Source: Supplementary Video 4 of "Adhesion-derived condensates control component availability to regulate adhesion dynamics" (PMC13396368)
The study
The authors examine tensin 1 (TNS1), an adaptor protein that links integrins with the actin cytoskeleton at focal adhesions. They use human osteosarcoma cells (U2OS) with doxycycline-inducible GFP-TNS1, and ask where the protein is found in cells and how it behaves over time.

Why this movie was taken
It is part of the basic live-cell description of GFP-TNS1; no drug treatment is mentioned for it. A single panel shows fluorescence in one colour: green is GFP-TNS1. According to the paper, GFP-TNS1 in these cells is found in focal adhesions, in condensates (rounded bodies without a membrane) and in a soluble cytoplasmic pool. The live imaging was probably done on a spinning disk confocal microscope. The clock printed at top left runs from 00:00 to 08:15 over 100 frames; read as minutes:seconds (the unit is not printed), this is about 5 s per frame. No scale bar is shown and the scale is not given.

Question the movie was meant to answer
How do the different GFP-TNS1 structures behave over several minutes in a living cell; do they move, and if so, which ones, where and how much?

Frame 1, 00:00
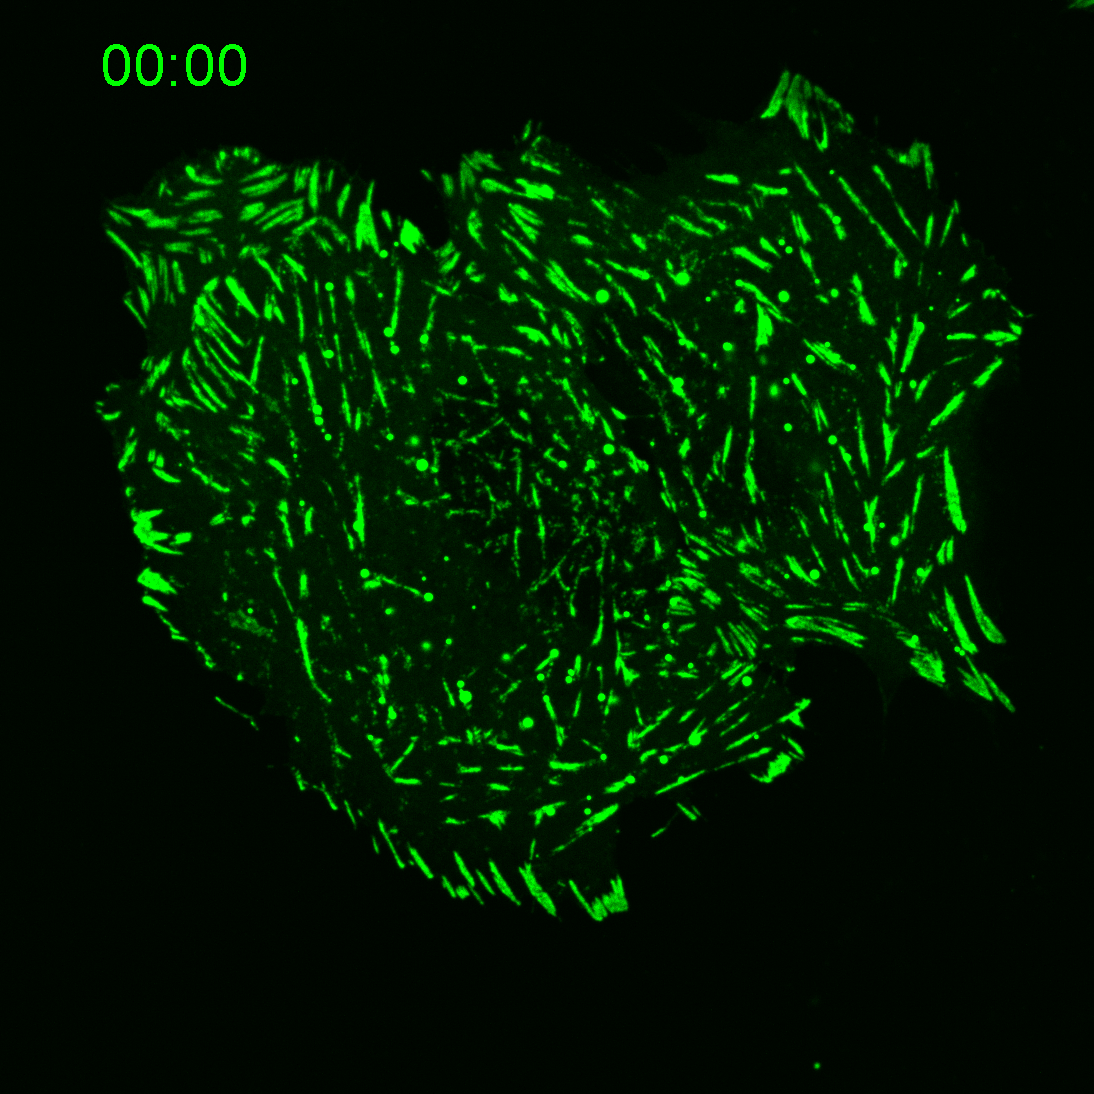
Tensin 1 helps couple the extracellular matrix to the contractile cytoskeleton: in other work, its PTB domain binds β-integrin tails while other regions bind actin. Tensins are also known to mark fibrillar adhesions, which mature from focal adhesions as actomyosin pulls integrins inward along the matrix.

Here GFP-TNS1 occupies all these sites at once. Thick, elongated focal adhesions line the protrusive edges and corners, mostly pointing outward along the likely direction of stress-fibre pull. Further in, thinner streaks and beaded segments form a meshwork beneath the cell centre, probably fibrillar adhesions. The territory is well spread and anchored; an adhesion-poor cleft running through it leaves open whether this is one cell or two abutting ones.

Dozens of round bodies of varied size fit TNS1 condensates, their roundness being what surface tension would produce in a liquid-like assembly. Many lie beside or at the tips of adhesions, others stand free, and a few are blurred, probably because they sit above the basal focal plane. The faint haze between structures is consistent with the soluble pool, which could exchange with both.

One frame cannot show mobility. The movie will test whether condensates drift, fuse or stay tethered while adhesions hold, slide or turn over.

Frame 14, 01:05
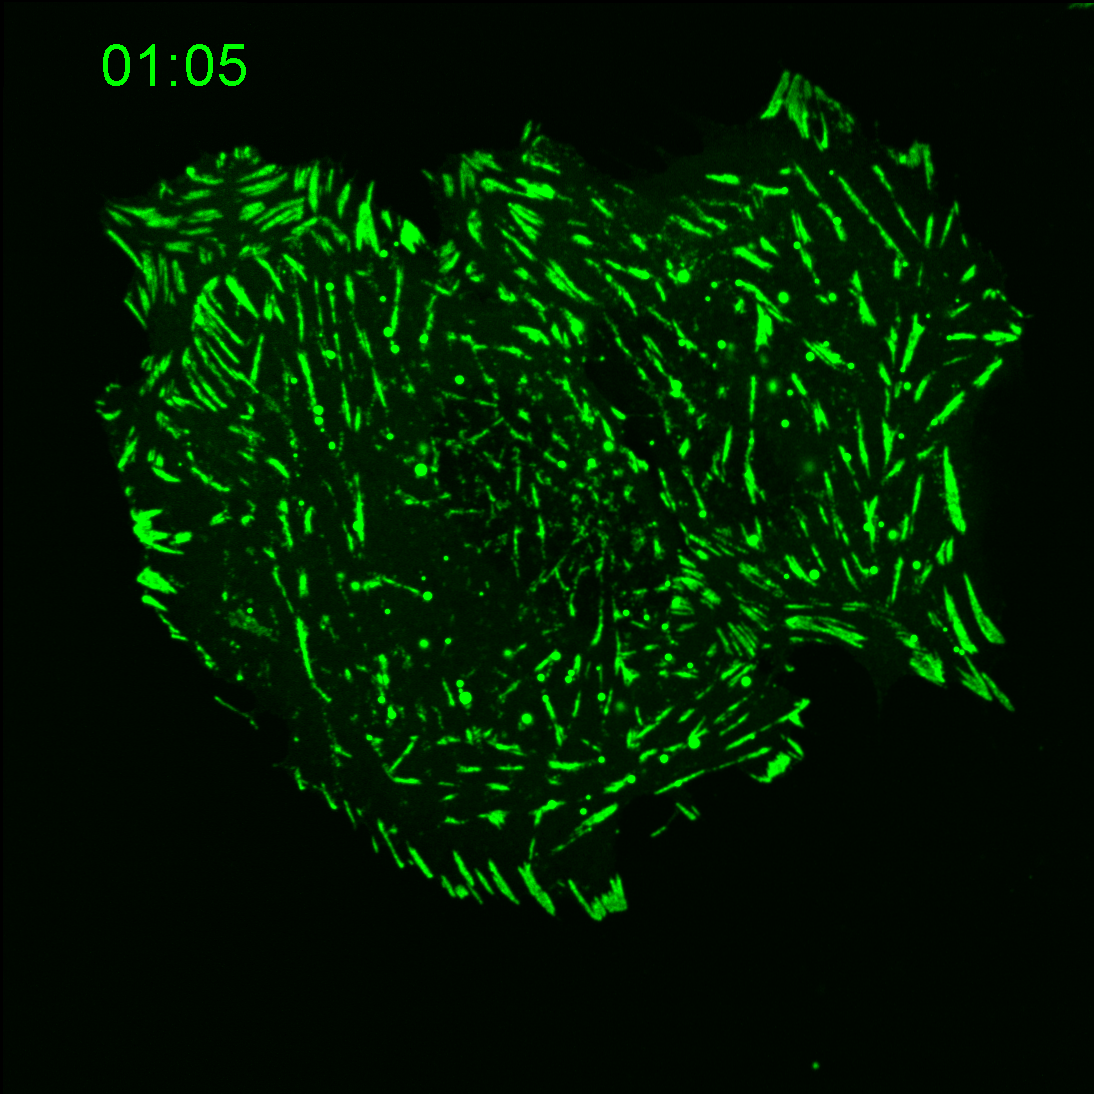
Over the first minute the adhesions hold their ground while the condensates move, so these two GFP-TNS1 structures are already distinct in mobility. Peripheral focal adhesions and the central fibrillar-like streaks keep nearly the same positions and outlines, as expected for TNS1 held through integrins to a fixed matrix, although its molecules could still be exchanging.

The clearest mover is a large condensate beside the adhesion-poor cleft. It travels roughly three of its own diameters, mostly in the first 20 s, then slows and stops against an adhesion by about 45 s. Its net path is directional, and nearby condensates do not share it, which argues against bulk cytoplasmic flow. Local actomyosin flow or transport is possible, with contact or crowding perhaps stopping it; whether it fuses with the adhesion is unclear.

Most other condensates only shift slightly, perhaps confined by the cytoskeleton. One blurred body in the lower cell sharpens, suggesting vertical movement into focus.

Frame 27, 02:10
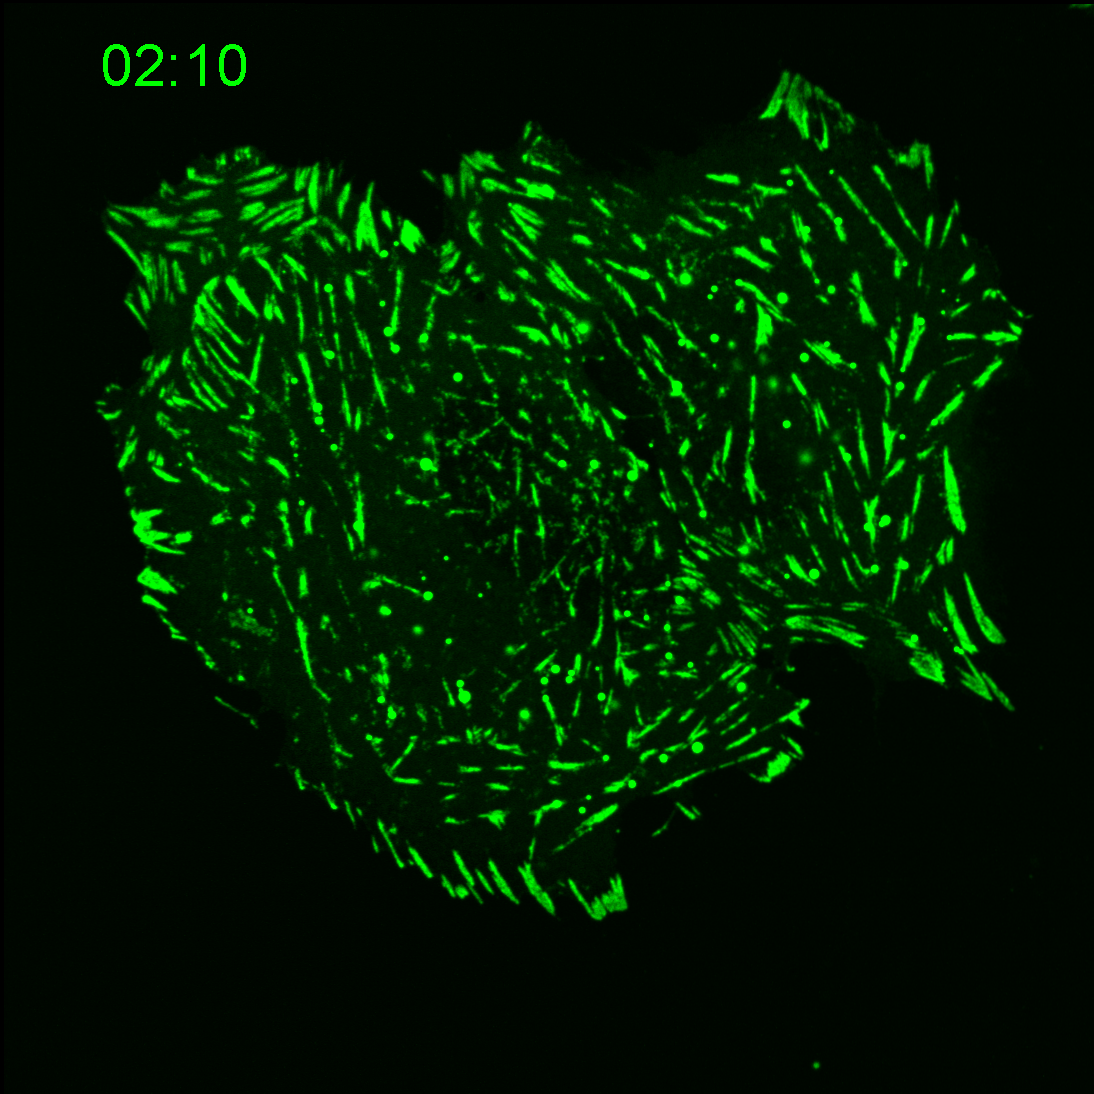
GFP-TNS1 condensates move intermittently while the adhesion network stays fixed. A large condensate on the cleft side of the central meshwork rests beside an adhesion, wavering by no more than about a diameter, until 01:35. It then travels roughly three and a half diameters by 01:50, more than half of it within a single 5 s step, and stalls beside another adhesion. Having left without visibly deforming or dragging the neighbouring adhesion, it was probably only transiently held there. Contact with an adhesion therefore need not mean fusion or lasting capture. A pause-and-run path suggests episodic cytoskeletal pushing or release from a cage, though organelle traffic could also displace it.

In the lower central cell, a smaller condensate apparently hops about three diameters by 01:15, then barely moves. Others blur or sharpen, consistent with vertical motion. Near the right-hand adhesions, two condensates now appear as one elongated body; fusion is possible, but overlap is not excluded.

Focal adhesions and most fibrillar-like streaks keep their positions and lengths, so integrin anchorage outlasts these movements, and whole-cell drift cannot explain them. Only at the fan-shaped corner lobe does the thin cell margin between adhesions draw in slightly, probably a local retraction of lamella.

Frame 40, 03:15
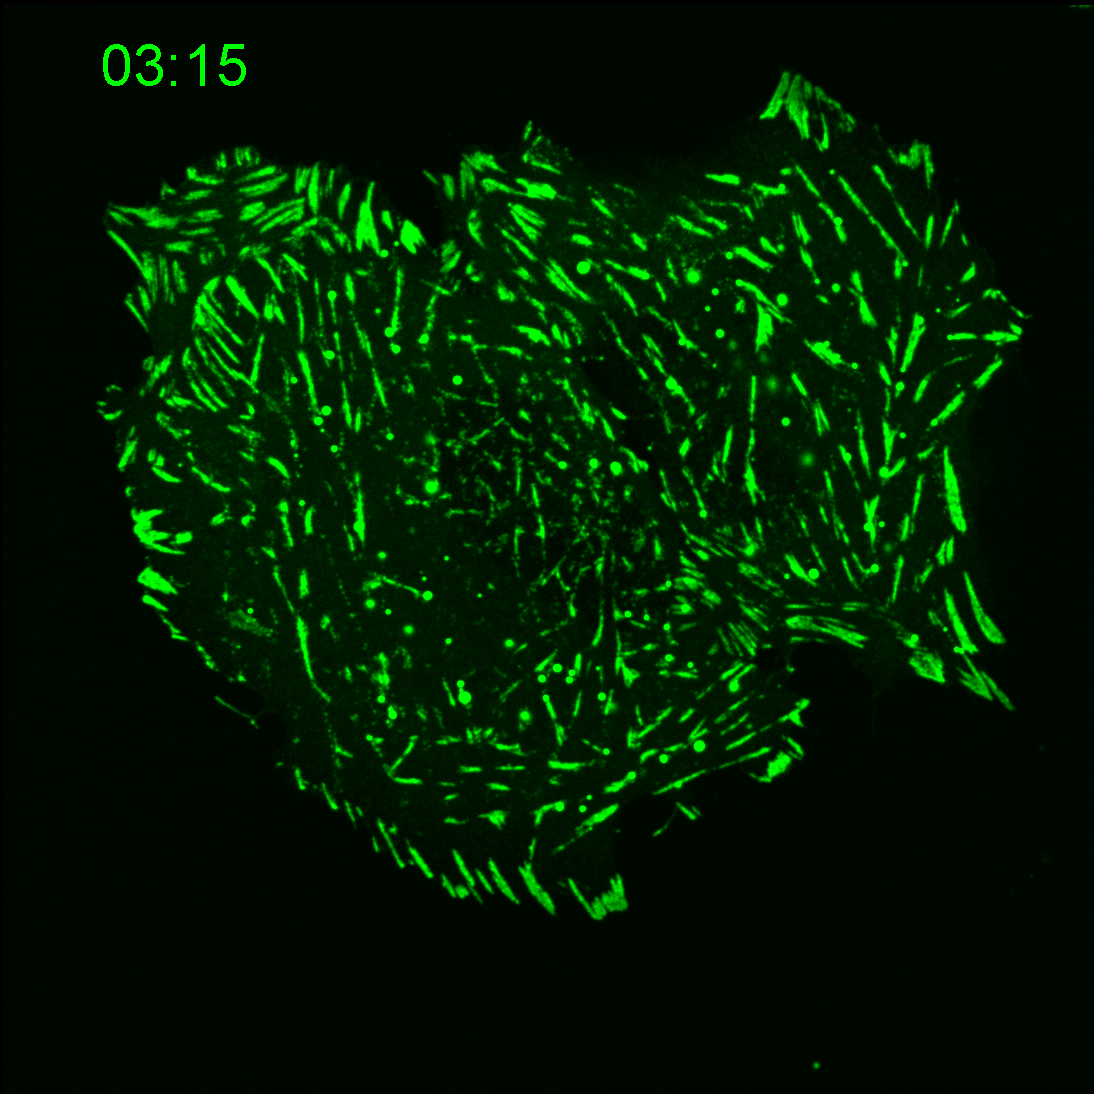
GFP-TNS1 condensates again move individually and in bursts. The large condensate beside the upper cleft stays put until about 02:20. It then passes outward between adhesions by roughly four diameters, reaching a new resting place by about 03:05. A large condensate left of the central meshwork shifts one to two diameters in nearly the opposite direction, mostly by 02:40. Opposed paths point to local forces, probably actomyosin or organelle traffic, rather than shared cytoplasmic flow.

The elongated body near the right-hand adhesions comes apart by 02:15: a small condensate stays where it was, while its larger partner runs about five diameters by 02:40, passing along the lane between adhesions. This is the longest run of the interval, and it favours overlap or brief contact over the fusion considered earlier. Another condensate from just below moves up about two diameters, then fades out of focus, probably rising from the basal plane.

The condensate that had run along the right edge of the meshwork instead shifts back and forth, then steps about two diameters back toward its neighbour by 03:15 without merging, suggesting confinement by a cytoskeletal cage or a loose tether.

Nearly all adhesions keep their positions and shapes, so integrin-anchored TNS1 remains the stationary population.

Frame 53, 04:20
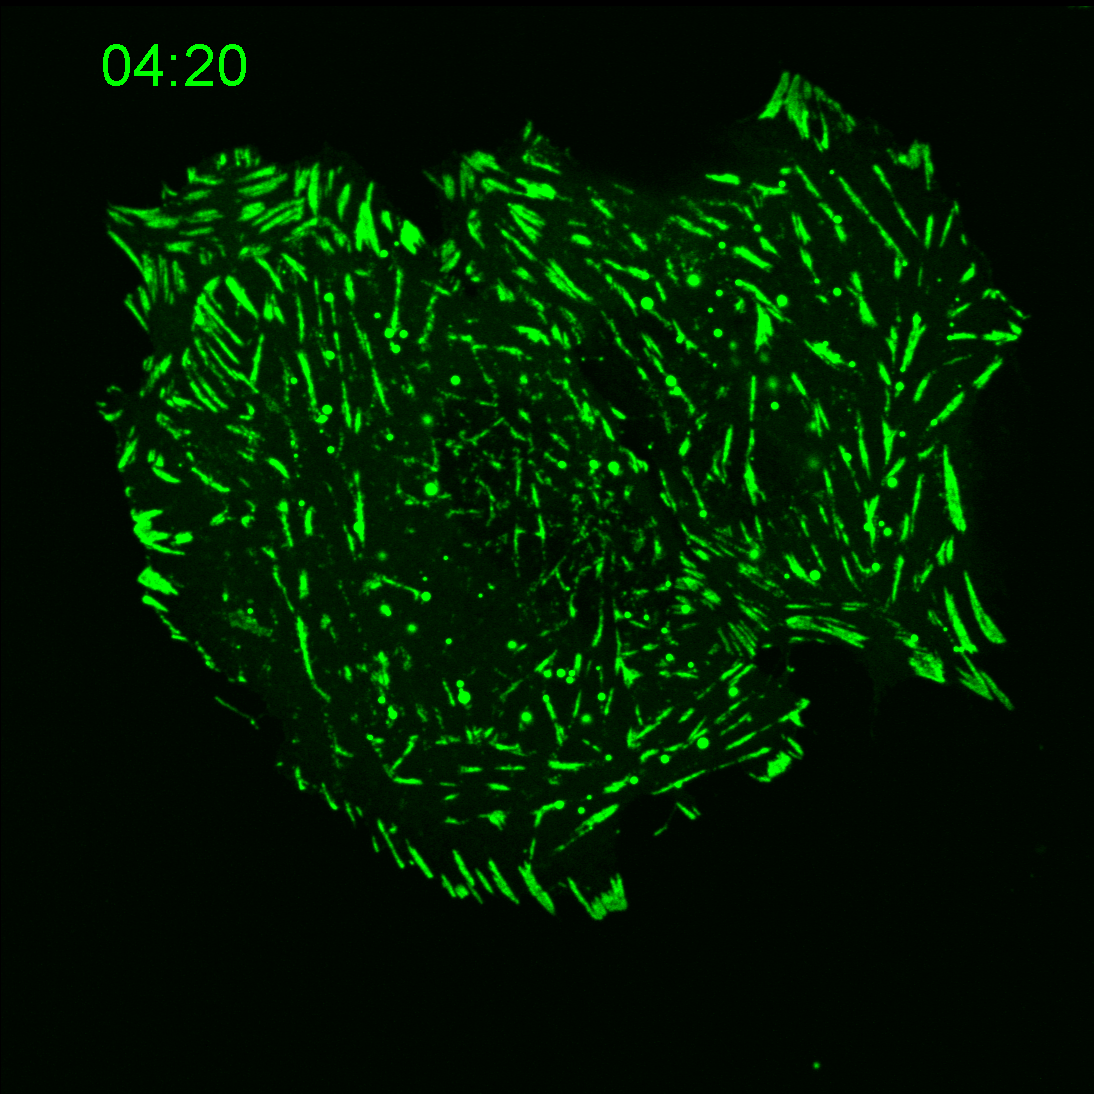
A GFP-TNS1 condensate makes another pause-and-run journey while nearly all adhesions stay in place. The large condensate that had just passed outward beside the upper cleft, probably the same one, rests only briefly. Between 03:15 and 03:40 it travels about six diameters, now turning away from the upper edge. It speeds up as it goes, covering nearly half the distance in the last 5 s step, and after a further wobble it falls back about a diameter to rest beside a thin adhesion streak. A turn within a minute argues against a constant cytoplasmic flow. The first part of the path roughly parallels neighbouring adhesions, but the fast step crosses a streak, so aligned stress fibres can at most guide it loosely; nothing here labels actin, microtubules or organelles.

A condensate among the right-hand adhesions goes out of focus and reappears about three diameters away after 03:50. Most others move no more than about a diameter, including the still-separate pair at the right edge of the central meshwork. That favours local confinement broken by occasional release or a push. One body in the upper right territory sharpens, probably entering the focal plane.

Most focal adhesions and central streaks show no clear sliding, growth or disassembly, even where the condensate passed, consistent with continued matrix anchorage. The exception is a small rim adhesion at the fan-shaped corner lobe, which fades as the cell margin beside it recedes.

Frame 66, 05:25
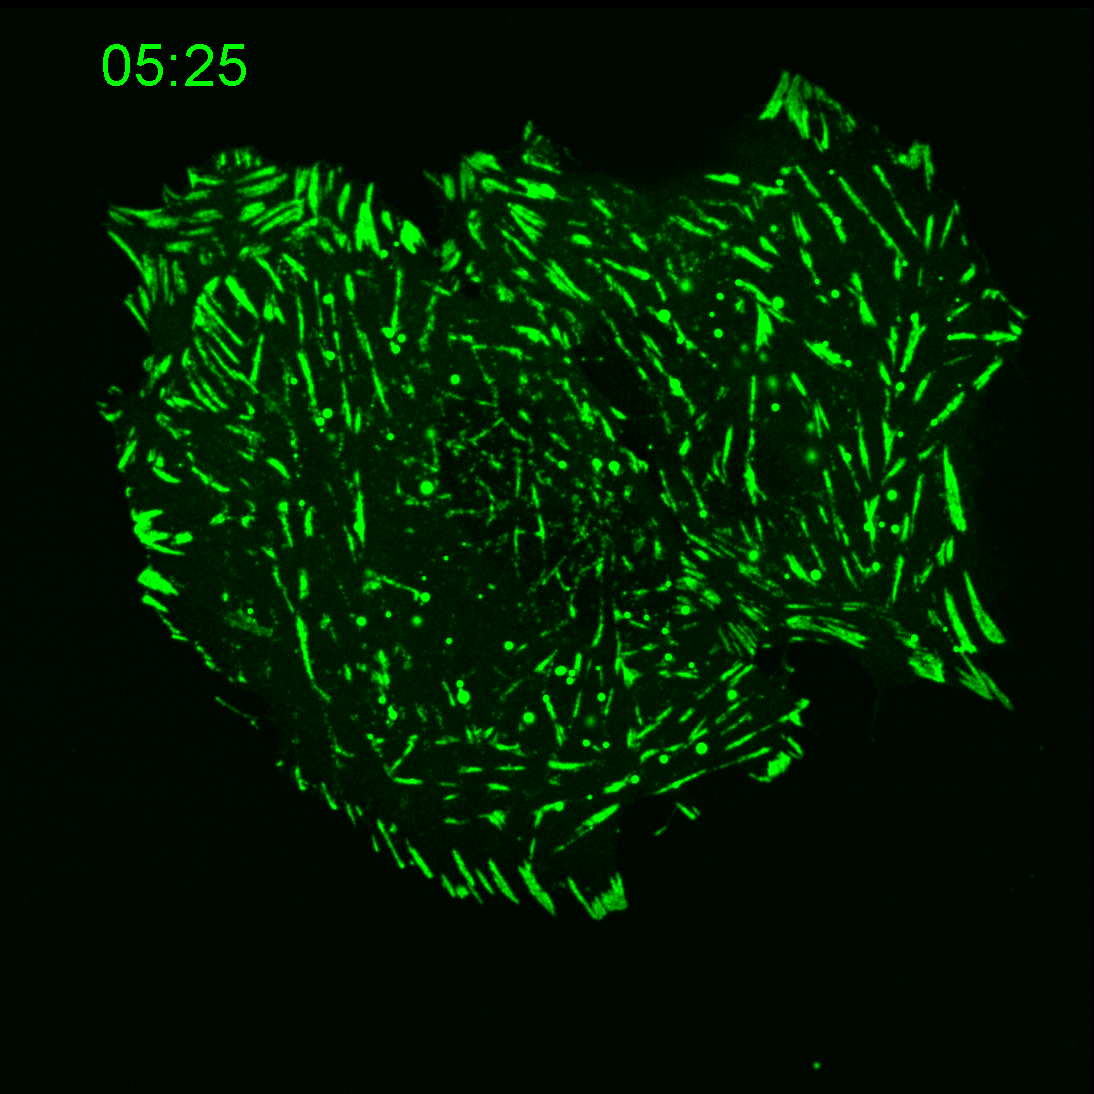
GFP-TNS1 condensates are mostly in a confined phase now, with short displacements rather than long runs. The large condensate beside the upper cleft, probably the earlier traveller, rests until 05:00, then shifts one to two diameters, mostly within the next 5 s. It moves along the neighbouring adhesion streak, which fits channelling by aligned stress fibres, though steric guidance alone could do this.

Condensates also merge and part. Below the central meshwork, two in a small cluster meet between 04:25 and 04:30 and become a single body that stays whole, turns and shifts as a unit. Its projected area settles about a quarter below that of the separate pair, close to what two spheres would show after pooling their volumes, so fusion is the likeliest reading, as expected of a liquid-like condensate. It is still somewhat elongated at 05:05, probably because a viscous interior rounds slowly; one body lying over the other is less likely but not excluded. At the meshwork's right edge the pair stays separate, so proximity alone does not ensure merging. Left of the lower meshwork, an elongated body gives way to separate ones, again favouring transient contact or overlap there. Some bodies blur or sharpen, probably moving vertically.

Most focal adhesions and central streaks remain in place, so anchored TNS1 still outlasts condensate rearrangement, although a small rim adhesion at the fan-shaped corner lobe is creeping inward.

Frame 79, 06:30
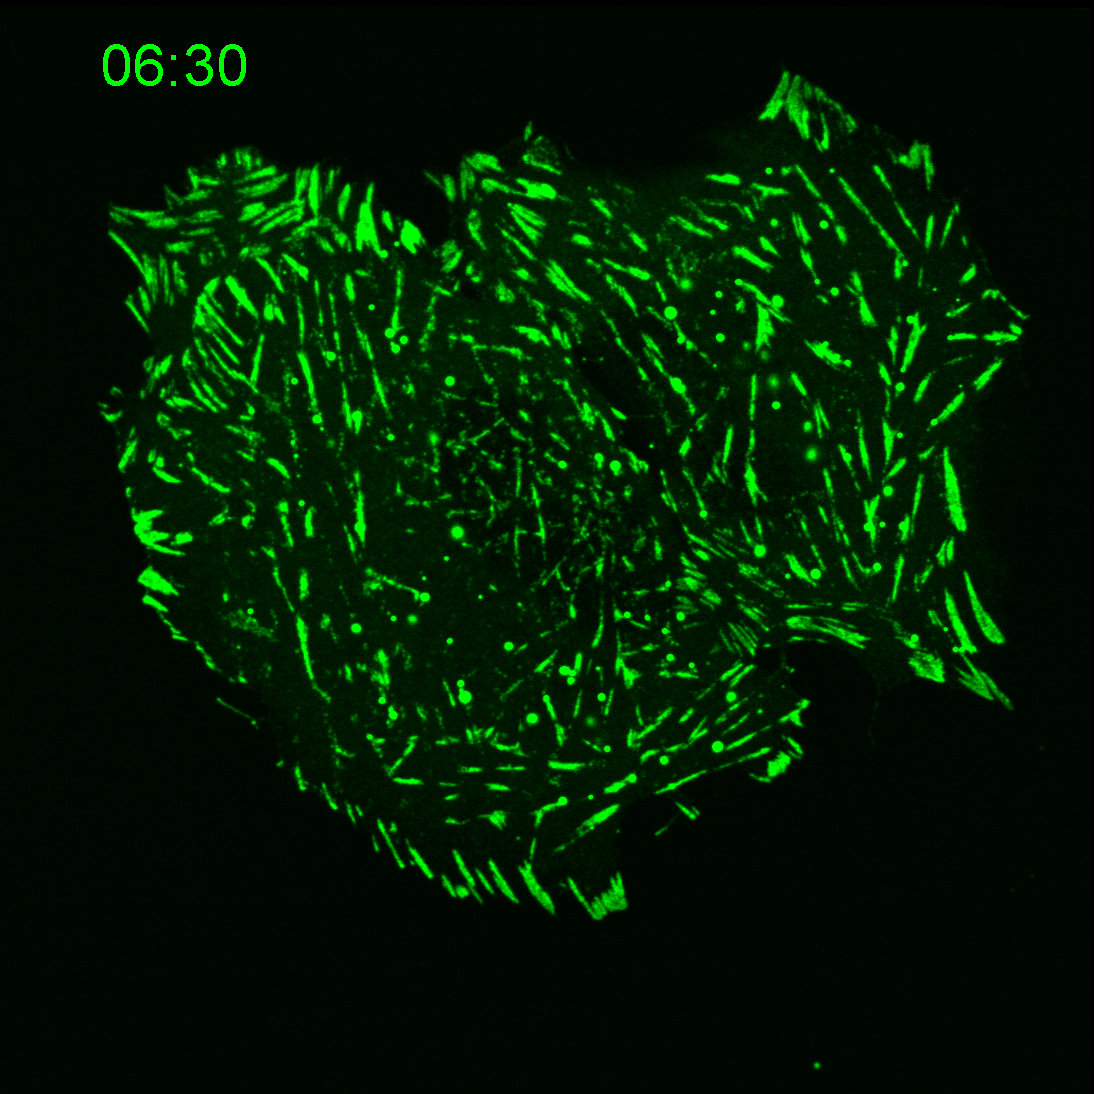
GFP-TNS1 condensates can switch from confinement to rapid runs, and a different one now takes its turn. The large condensate left of the central meshwork first wavers about one diameter toward the upper edge and back, returning by 06:05. After 06:10 it jumps: by 06:20 it has gone about three and a half diameters downward and toward the cell centre, and by 06:30, slowing, about four and a half. Smaller neighbours hardly move, although thermal diffusion alone should favour them. The jump therefore probably reflects a local force, such as actomyosin contraction, or a push from organelle traffic. The condensate looks slightly elongated at 06:20, but motion during exposure could explain this as well as deformation.

Another condensate, between the lower adhesions, shifts about one diameter along their axis, while the probable earlier traveller beside the cleft moves little. The pair at the meshwork's right edge remains separate. In the small cluster below, the body formed by two condensates is nearly round by about 05:55 and still single, which strengthens the case for fusion; it now touches two smaller neighbours that keep their own outlines.

Most focal adhesions and central streaks again hold their positions, consistent with TNS1 anchored there to the matrix through integrins. At the fan-shaped corner lobe, a small rim adhesion slides inward by nearly half a condensate diameter, so anchorage is not absolute at a receding margin.

